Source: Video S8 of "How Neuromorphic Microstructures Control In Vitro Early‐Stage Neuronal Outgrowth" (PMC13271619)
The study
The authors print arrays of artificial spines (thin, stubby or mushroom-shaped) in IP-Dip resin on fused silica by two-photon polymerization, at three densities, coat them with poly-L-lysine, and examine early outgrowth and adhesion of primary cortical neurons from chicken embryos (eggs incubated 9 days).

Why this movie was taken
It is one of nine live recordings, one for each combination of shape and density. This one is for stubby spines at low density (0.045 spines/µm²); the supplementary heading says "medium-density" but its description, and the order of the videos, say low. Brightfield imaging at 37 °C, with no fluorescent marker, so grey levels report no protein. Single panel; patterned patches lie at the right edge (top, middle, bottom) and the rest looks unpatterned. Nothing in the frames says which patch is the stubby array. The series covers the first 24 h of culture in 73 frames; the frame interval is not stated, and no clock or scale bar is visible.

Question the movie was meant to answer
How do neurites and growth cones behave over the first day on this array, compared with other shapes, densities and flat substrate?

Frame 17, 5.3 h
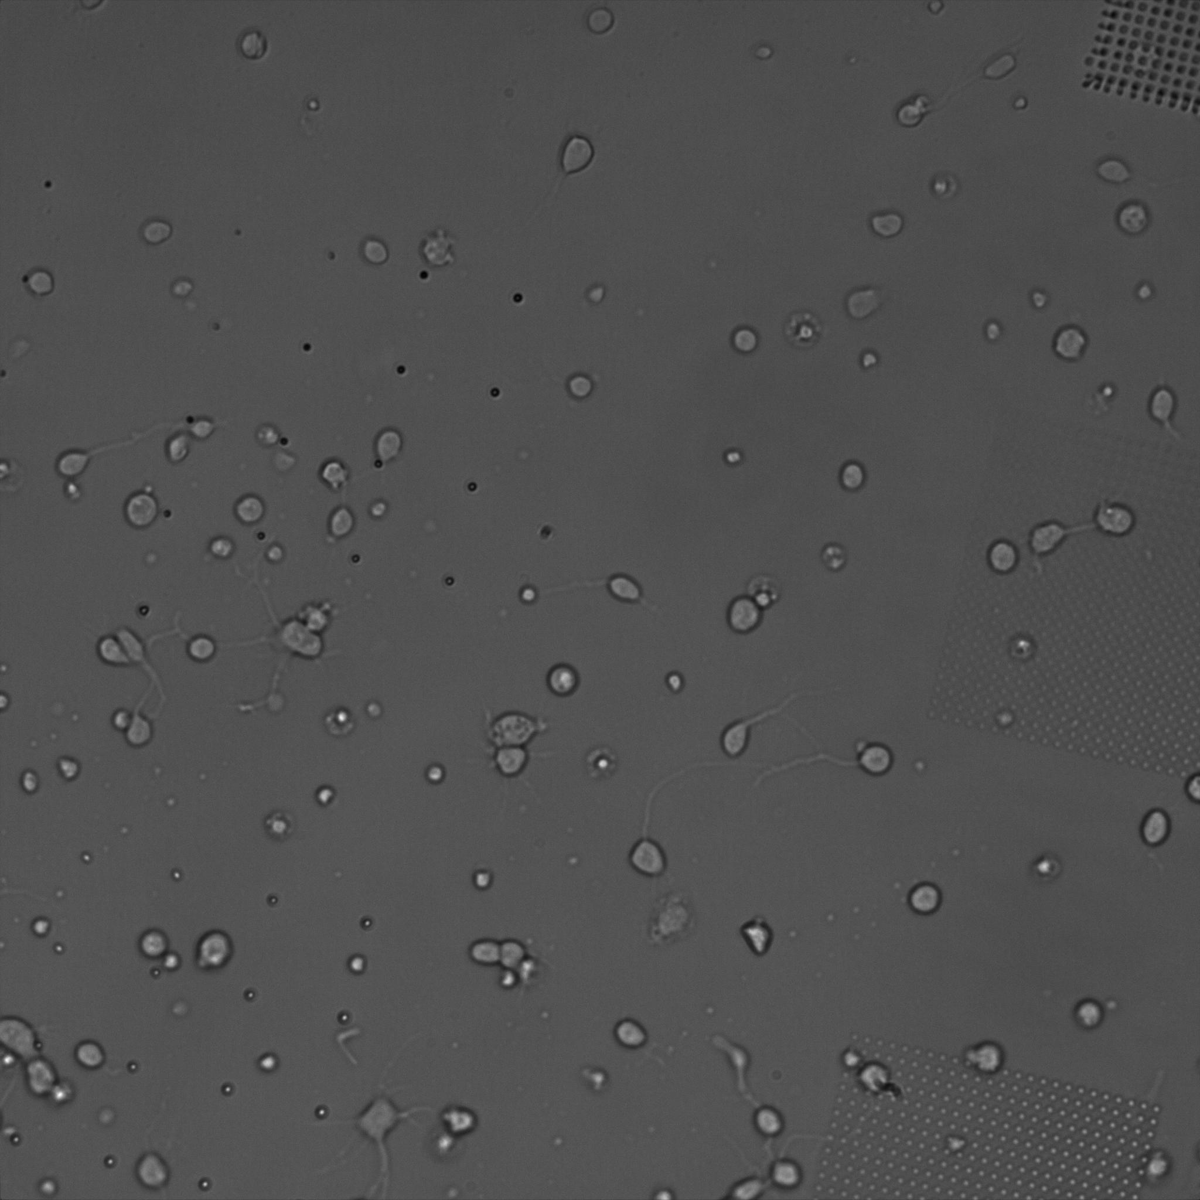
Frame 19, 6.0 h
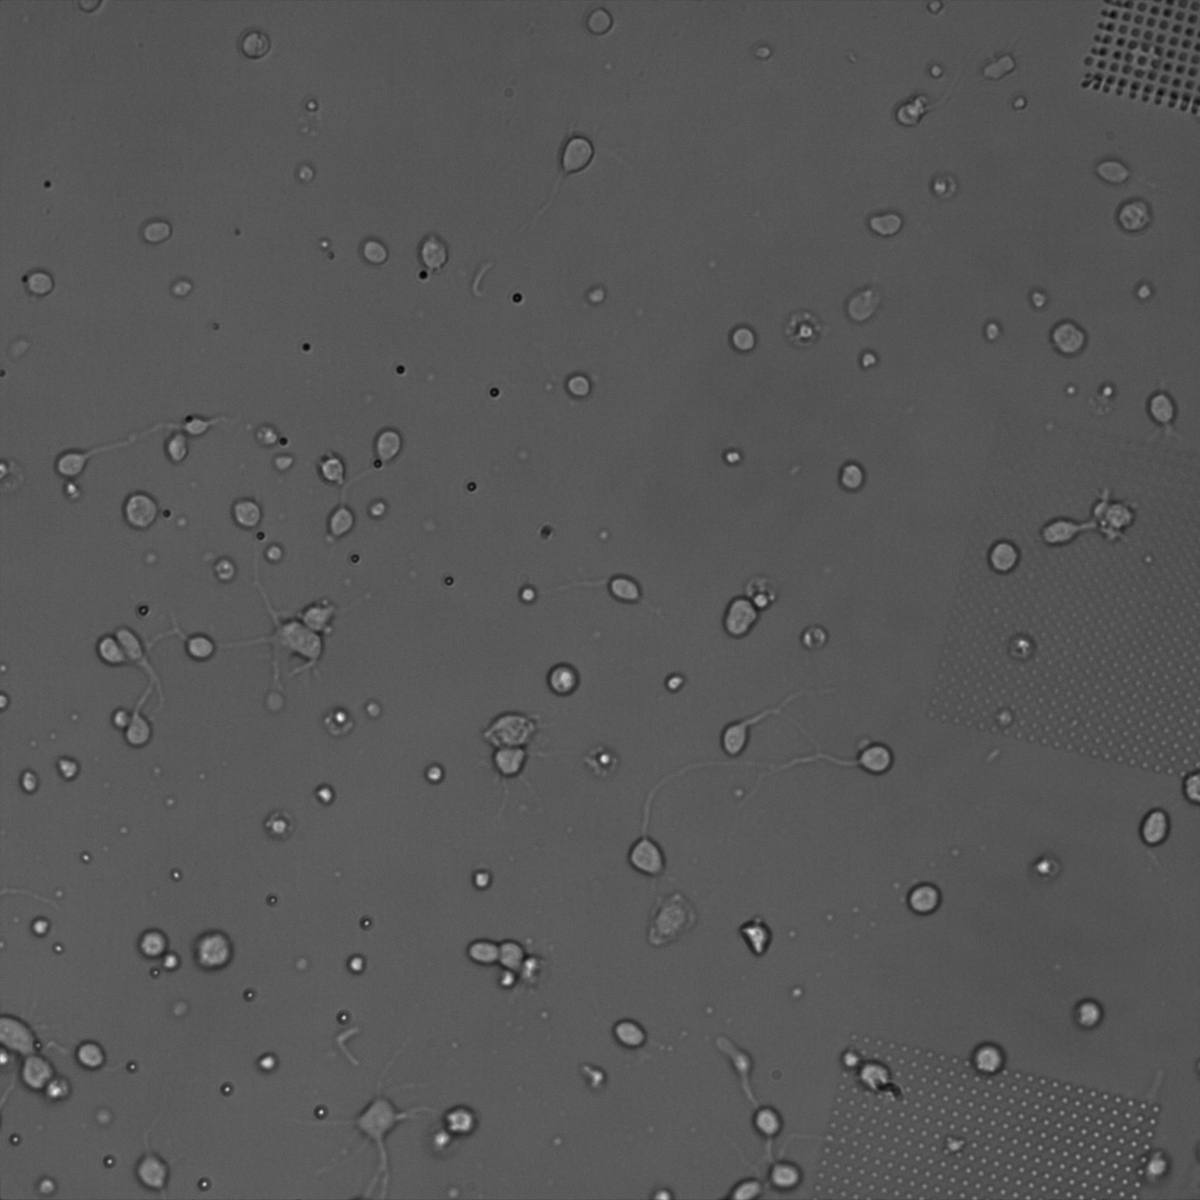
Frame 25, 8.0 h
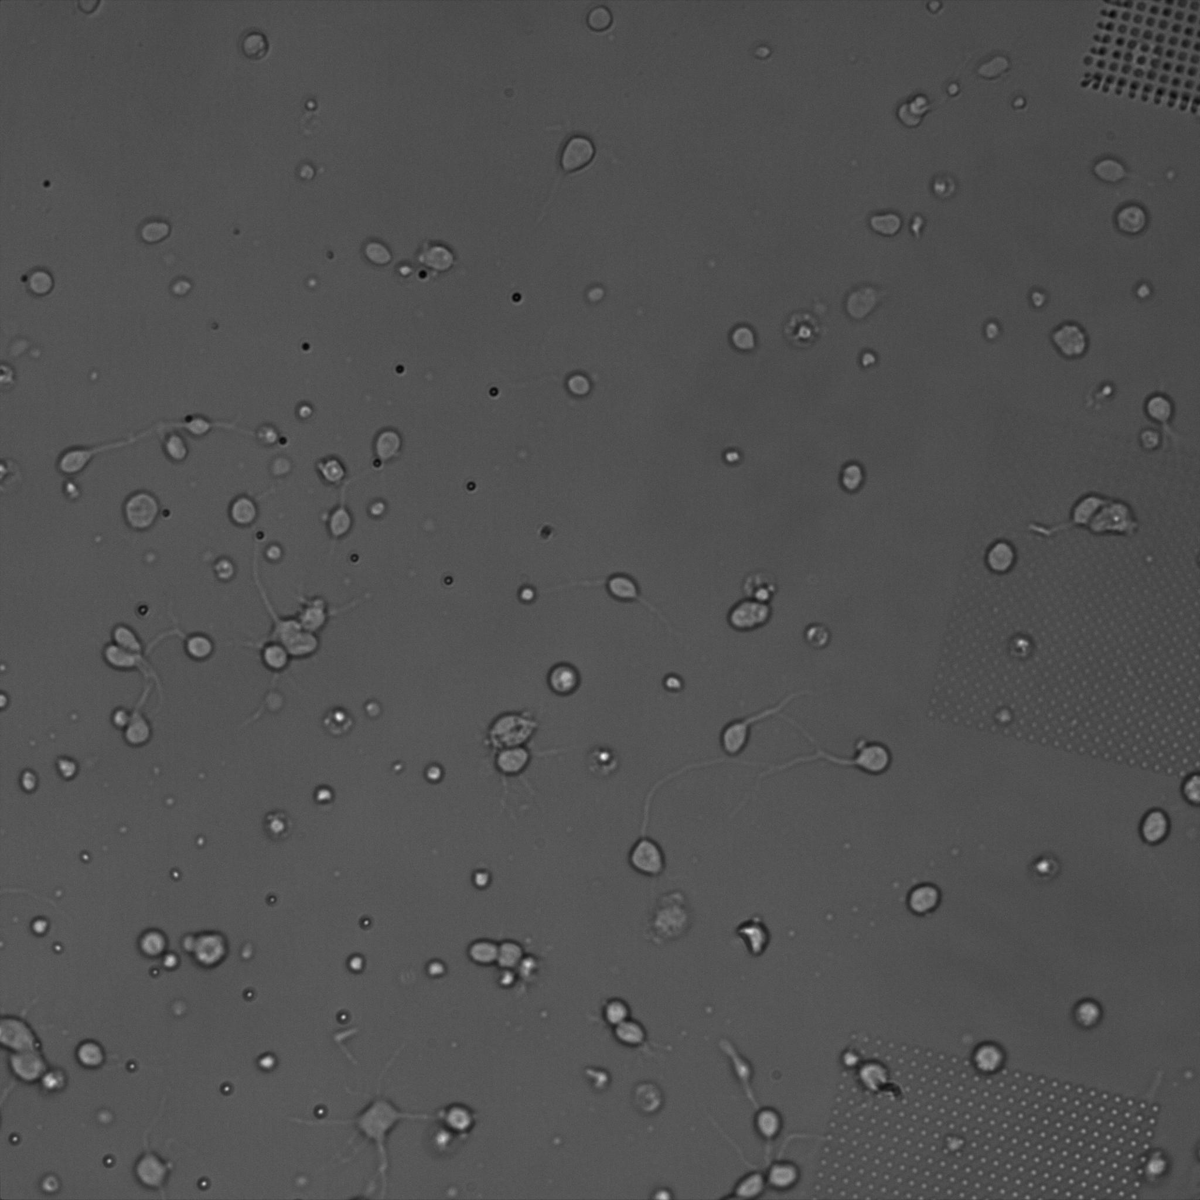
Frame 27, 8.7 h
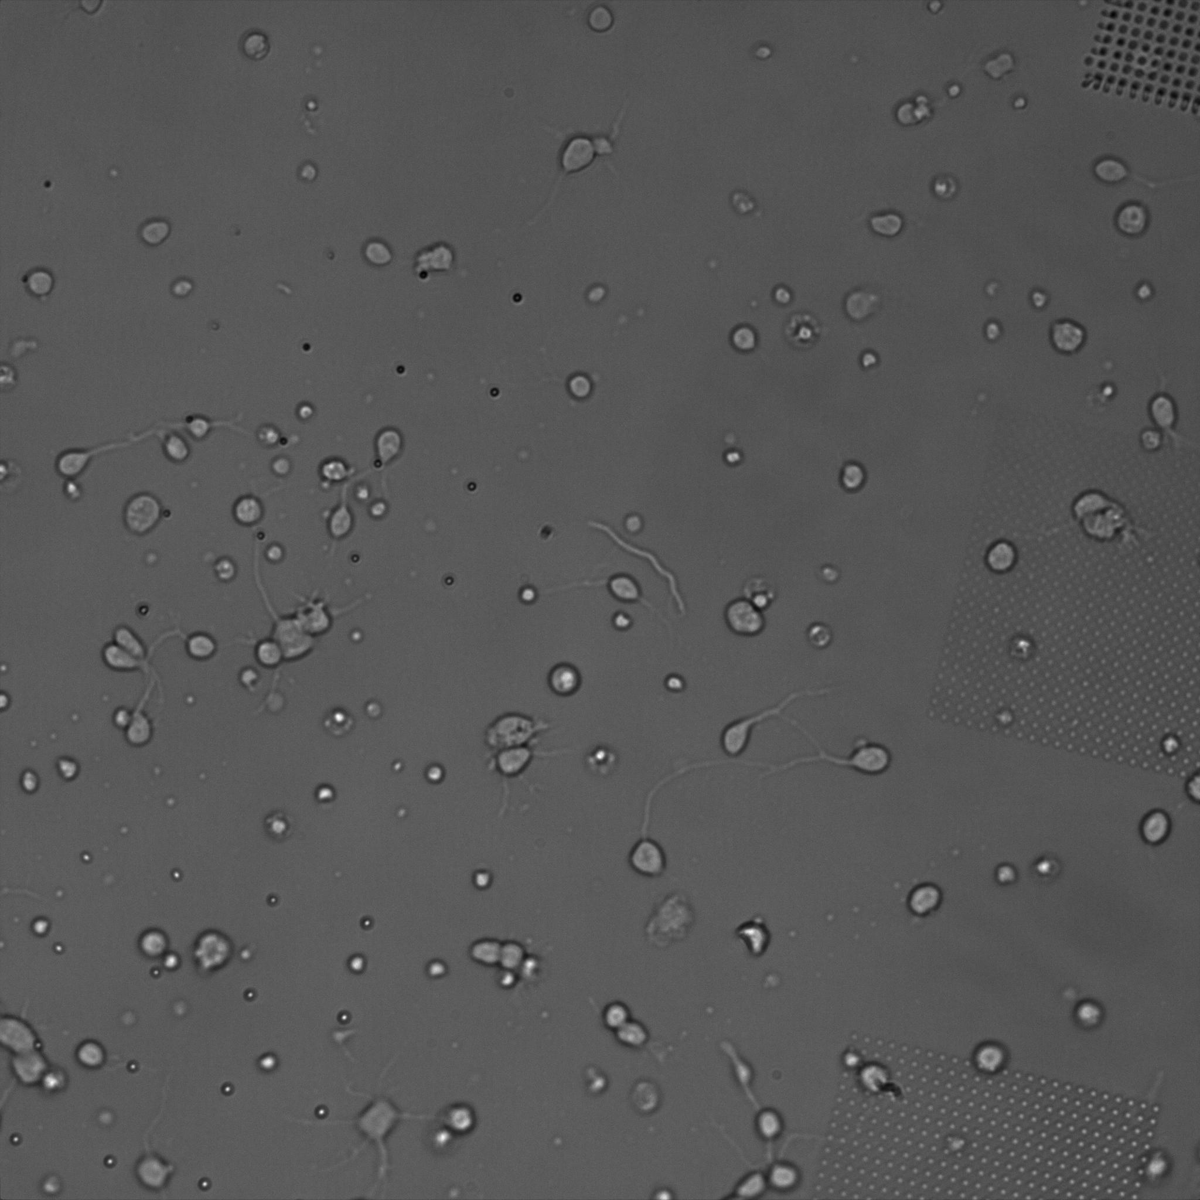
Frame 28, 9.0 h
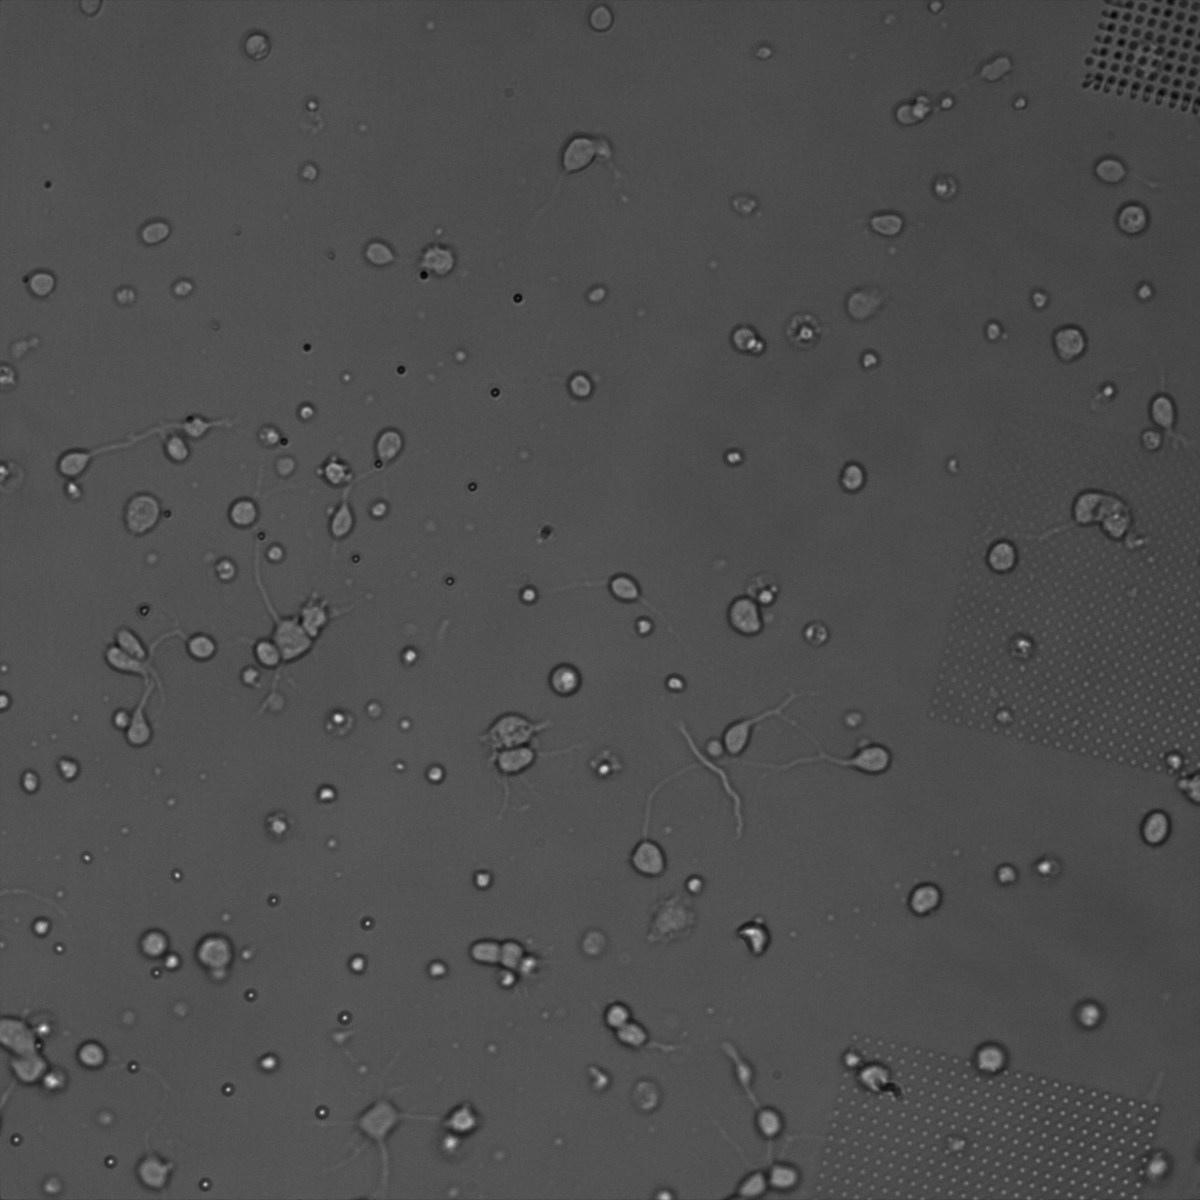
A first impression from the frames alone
A neuron switches partner: it joins one cell, then pulls itself onto another and leaves the first. Seen: two cells are bridged by 5.3 h and abut by 6.3 h. They separate into two clearer somata from 12.3 h, as their neurite reaches a third cell (12.7 h) and thickens. The third cell becomes angular (15.3 h) and tapers into the link (18.3 h) before the nearer soma moves, after about 19 h. That soma abuts the third cell by 23.3 h, well apart from its old partner. Inference: the order (contact, thickening, target deformation, soma movement, old adhesion lost) suggests competition between two adhesive links, with tension building for hours before an adhesion yields. The wait could be the time needed to load the link, mature a junction or loosen soma-substrate adhesion. The spines need not take part.

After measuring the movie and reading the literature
A young neuron leaves one neighbour for another
Over one day in culture, a chick neuron joined one cell within an hour, then sent a process to a different cell, and over about ten hours the link shortened until the neuron sat beside the second cell and had come apart from the first; what pulled it was not tested.

Mechanism first: no force, adhesion or cytoskeletal test can be run on these brightfield files, so tension and competition remain inference. And a link does not by itself bring cells together: of 10 linked pairs in this movie at frame 40, 5 changed little by the end; of 4 cells that abutted one cell and were linked to another, 2 switched (by eye).

The event itself is real, tracked once. A neuron settles beside one cell (A) at 4.7 h, bridges to another (C), and its soma reaches C within an hour. Its trailing process contacts A at about 13 h. From then the distance to A, flat before, shrinks at about 2.4 px/h and, after 20.9 h, at about 14 px/h; at an inferred 0.31 µm/px, about 0.7 and 4.4 µm/h. By 23 h the neuron sits against A, apart from C.

Three points alter the first account. The 'waiting' phase is not waiting: the link shortens throughout, partly because A shifts about 12 px towards the neuron; the neuron then makes the fast move of about 45 px. Its earlier move to C came within an hour of bridging, so a delay of hours is not general. And C follows for about 28 px, joined by a strand at frame 67, before separating. C's later backward step is close to its jitter, and C was blebbing before contact, so a failing partner could explain release. Thickening of the link is weak by measurement.

Related behaviour is seen elsewhere. In S9 a neuron is drawn into a cluster and moves back along its opposite process. In S5 a soma joins its neighbour between patches. In this movie a large cell at the left leaves an abutting cell and moves up a link, on what the lattice shows to be the 30 µm array; the featured cells sit on a 4 µm array. So this is no test of stubby low-density spines.

The source paper analyses neurites, growth cones and adhesion, and does not mention this in the passages, captions and Figures 1, 2, 4 and 5 seen; the pictures of S6-S9 could not be viewed. The nearest paper opened, PMC3222678, already proposes that linked neurons drag each other together by tension. What is left is a single-cell partner change, within a day and on poly-L-lysine. A modest new case of a known kind; cutting the link during slow shortening would decide the cause.

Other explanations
1. Active soma translocation along a leading process, with contact as anchor or direction: about 35%, overlapping with tension. For: B becomes spindle-shaped and moves fast late; PMC11790904 shows soma movement triggered by tension. Against: A also shifts and deforms, and C moves along. Brightfield cannot separate them.
2. C is unhealthy and lets go, with no contest: about 30%. For: C is rough and blebbing before contact and strongly later. Against: C stays beside B for about 15 h and follows it to about frame 68.
3. C moves by its own blebbing and the shared movement is chance: about 15%. C jitters about 5 px per frame, but its 28 px shift matches B in direction and time.
4. Spines cause the switch: under 10%, not formally tested. A soma also joins its neighbour between patches in S5, and the second switch in this movie is on a 30 µm lattice.
5. Drift, focus or identity error: under 3% for the main sequence. B and C are least separable while they overlap (frames 22-37).
6. The third cell did the moving: rejected for the fast phase; in the slow phase A supplies about 12 px.

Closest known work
Nearest: PMC3222678 (opened by passages), rat hippocampal neurons on patterned surfaces. Same: neurites touch, depart, then adhere; straight fascicles imply tension; its working model says the cell exerting the stronger force drags neighbours closer, giving adhesion and clustering; somata cluster over days. Differs: collective clustering at 2-12 days on geometric islands, and it reports zero long-term soma displacement on coatings other than Matrigel and laminin, whereas here a soma moves about 14 µm on poly-L-lysine within 24 h. Left as new: the single-cell record of joining one cell, then shortening an opposite link, then leaving the first. The passages I read do not describe such a switch.
PMC11790904 (opened by passages): leading-process extension raises membrane tension, opening Tmem63b and activating actomyosin, which drives somal translocation. Same: tension and soma movement. Differs: migrating olfactory interneurons, no second partner.
PMC6783273 (not opened): clustering by migration and outgrowth in cortical cultures. PMC5561127 (not opened): cell bodies displaced by extrinsic force while axon tips stay attached. PMC5478281 (not opened): axon tension against axon-axon adhesion.
From memory, untested: Hanein and colleagues (2011), neurite tension determines soma migration; two searches did not return it.

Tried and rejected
Debris as a drift reference slipped; whole-image registration used instead. The lower chain of this movie is not a switch: two abutting somata realign along a link and stay together. S7's left cluster shows a soma moving along a link and later slightly away, not a clean switch. S5 shows one soma joining another about 12 h after first contact and staying. Central linked cells kept their distances. A silent waiting phase was rejected, and so was the left of this movie as flat control.

